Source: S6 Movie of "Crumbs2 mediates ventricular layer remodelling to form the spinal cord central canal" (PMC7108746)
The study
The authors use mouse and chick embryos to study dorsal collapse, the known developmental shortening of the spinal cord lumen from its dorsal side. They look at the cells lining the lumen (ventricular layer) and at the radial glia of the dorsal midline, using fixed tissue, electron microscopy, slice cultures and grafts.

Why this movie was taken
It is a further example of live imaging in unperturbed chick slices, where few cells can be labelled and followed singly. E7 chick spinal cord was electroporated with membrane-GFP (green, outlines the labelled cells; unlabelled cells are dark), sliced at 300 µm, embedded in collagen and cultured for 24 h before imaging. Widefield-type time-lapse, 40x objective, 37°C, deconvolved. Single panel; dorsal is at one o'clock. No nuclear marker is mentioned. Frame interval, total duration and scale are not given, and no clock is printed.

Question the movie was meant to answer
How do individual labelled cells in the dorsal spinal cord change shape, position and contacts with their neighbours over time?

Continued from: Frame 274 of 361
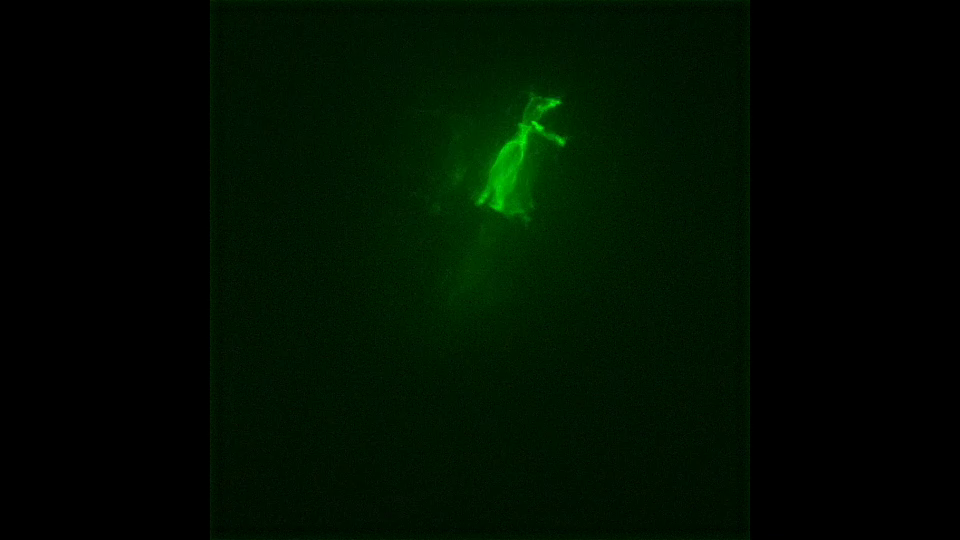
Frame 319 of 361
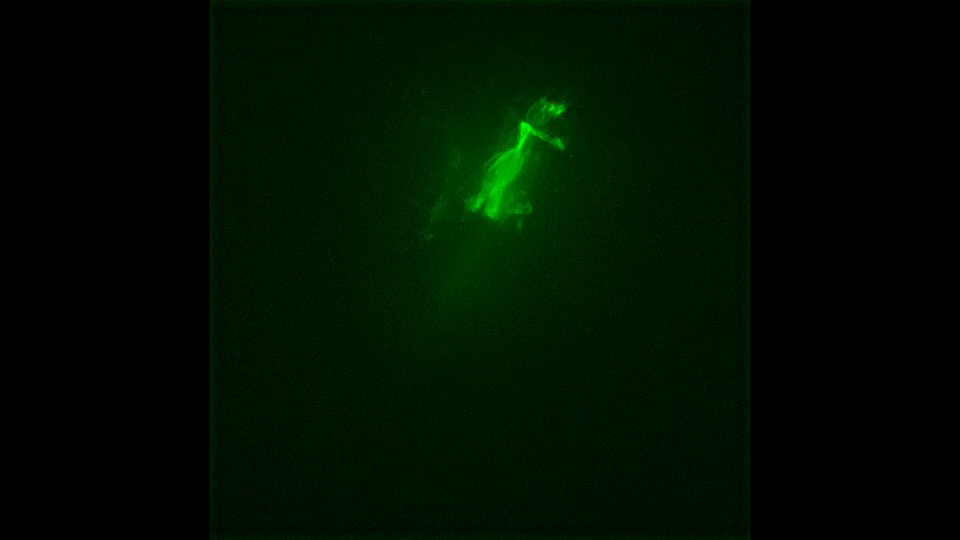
The bright cell keeps its ventral foot anchored while its body slims and tapers into the dorsal neck, so cell content probably shifts dorsally again. Just before this, a smooth, rounded contour bulges above the ventral edge for only two successive exposures and then disappears. It could be a nucleus reaching the foot or a very brief rounding, but it may belong to a neighbour, and no daughters can be resolved.

The straight side process now joins the neck at a bright, sharp bend, with no gap, which favours it being a branch of this cell. Its tip swells, thins and flares while the shaft persists, so the shaft seems stabler than the membrane at its end. The dorsalmost finger keeps cycling between veil, loop and knobs, probably through repeated contraction and protrusion.

Along the ventral edge, the small foot becomes clearer and spreads into a ruffled end. Right after the bulge, the ending that carried the short ventral cell's tail lifts dorsally and leaves its outermost tip behind as a small, lasting bead. New neurons in chick spinal cord shed their apical tip as they detach (PMC5653239), so this is a candidate, but a thin link may remain below detection. The oblique cell returns as a dim spindle, favouring focus over loss.

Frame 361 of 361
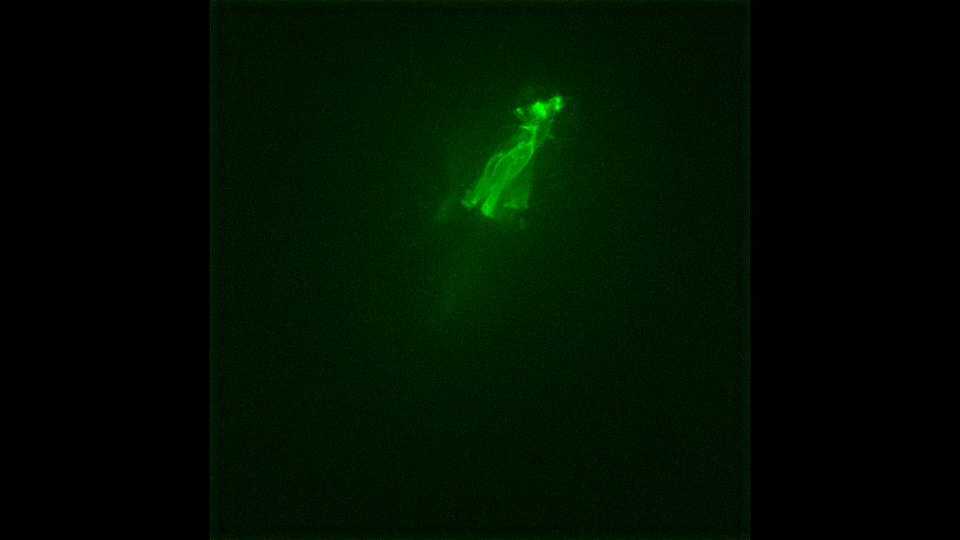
The cells keep their ventral feet roughly aligned to the end while the long-lived side process finally withdraws. That process first thins and then shrinks to a short spike, so its shaft was not permanently stable as I suggested. Meanwhile a spur on the opposite side of the neck grows, swells briefly into a bright knob and flattens again. Shortly before the end, a long curled lobe rises from the neck region and is gone one exposure later. Membrane may be passing from the old branch to new ones, though nothing here traces it. A lobed protrusion also pushes out from the body's flank and is quickly lost. At the dorsal tip, veils and loops fold into a cluster of bright knobs, probably through renewed actomyosin contraction.

The bodies resolve into slimmer columns, with a clearer cleft between two feet. The small foot now appears as the base of a fainter, tapering cell, supporting several neighbours sharing an anchored ventral surface, although its polarity is unproven. The bead stays where it was, apart from the ending above it. The oblique cell ends as a short, dim remnant close to the same row of feet. These cells constantly remodel their processes; no division is visible, and detachment is suggested but not proved.

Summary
Cells of the dorsal spinal cord are long and polarised. Neighbours normally hold together at apical junctions while processes and cell bodies move, and in this mosaic the ends remodel far faster than the bodies travel. From frames 1 to 34, tips swell, fold, extend and withdraw, including a hair-thin ventral process and the plump cell's sideways process. The short ventral cell rounds by frame 34, pushes out and recovers a side lobe (46–70), then stays rounded until about frame 133 before shrinking, with no daughters seen. A straight ventral edge is clear by frame 106. From about frames 94 to 118 a soma-like oval lies beside the bundle along the sideways process, then fades. From frames 145 to 361, the bright cell keeps its foot while its dorsal process shortens, branches and re-extends. Throughout, the oblique cells swing upright, from about 40° to about 70°, and their feet close on the bundle. At frame 361, slimmer columns end in roughly aligned feet beneath knobbed dorsal tips. Actomyosin contraction alternating with protrusion is a probable driver. The 361 frames hold 121 exposures, each shown three times; no interval is given.

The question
The movie answers this partly. Shape change is clear: dorsal tips remodel throughout (frames 25, 229, 361), and the ventral cell rounds and relaxes. Position changes slowly but substantially: the bright foot barely moves, yet the gap between the remaining oblique foot and the bundle shrinks from roughly half a bundle length to about a fifth. The oblique cells and the bundle turn in opposite senses, so the slice did not simply rotate. Contacts are poorly resolved. The oblique cells lose their visible dorsal strand to the bundle's tip after about frame 112, and fine filaments from one oblique foot run along the row (193–241). Two events could be detachment: the oval beside the bundle, and a bead left behind when the short ventral cell's end lifts (about frame 283 onward). Neither is proved, because unlabelled cells are dark and there is no junction, lumen or nuclear marker. The oblique cells go on fading after the total signal levels off near frame 90, so uniform bleaching is not the whole cause; depth or real loss remains possible.

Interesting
1. The ventral feet stay in a row and draw together while the dorsal ends are restless. Feet anchored by junctions to a shrinking lumen surface would do this, and other work describes roof plate cells stretching while their tips keep contact with the shrinking lumen (PMC8395932). I am fairly confident of the convergence, not of the polarity or identity. Imaging ZO-1 or N-cadherin with F-actin would test it, as would laser cutting at the foot.

2. The short ventral cell stays rounded for about two dozen exposures without visible division, then thins, draws up its end and leaves a bead. It could reflect sustained cortical tension, nuclear movement, failed mitosis or preparation to detach; chick neurons shed their apical tip on leaving (PMC5653239). I am confident of the shape changes, less of the bead's origin. A histone reporter with a ZO-1 or centrosome reporter, then mild myosin II inhibition, would separate these.

3. The straight side process lasts about 35 exposures (frames 250–358), then shortens to a spike by frame 361, while its tip keeps changing and new spurs form opposite. Its shaft may be stabilised by microtubules or a contact. Confidence in that cause is low, and its parent cell is only probable. Sparse multicolour labelling with a microtubule reporter and brief nocodazole treatment would help.

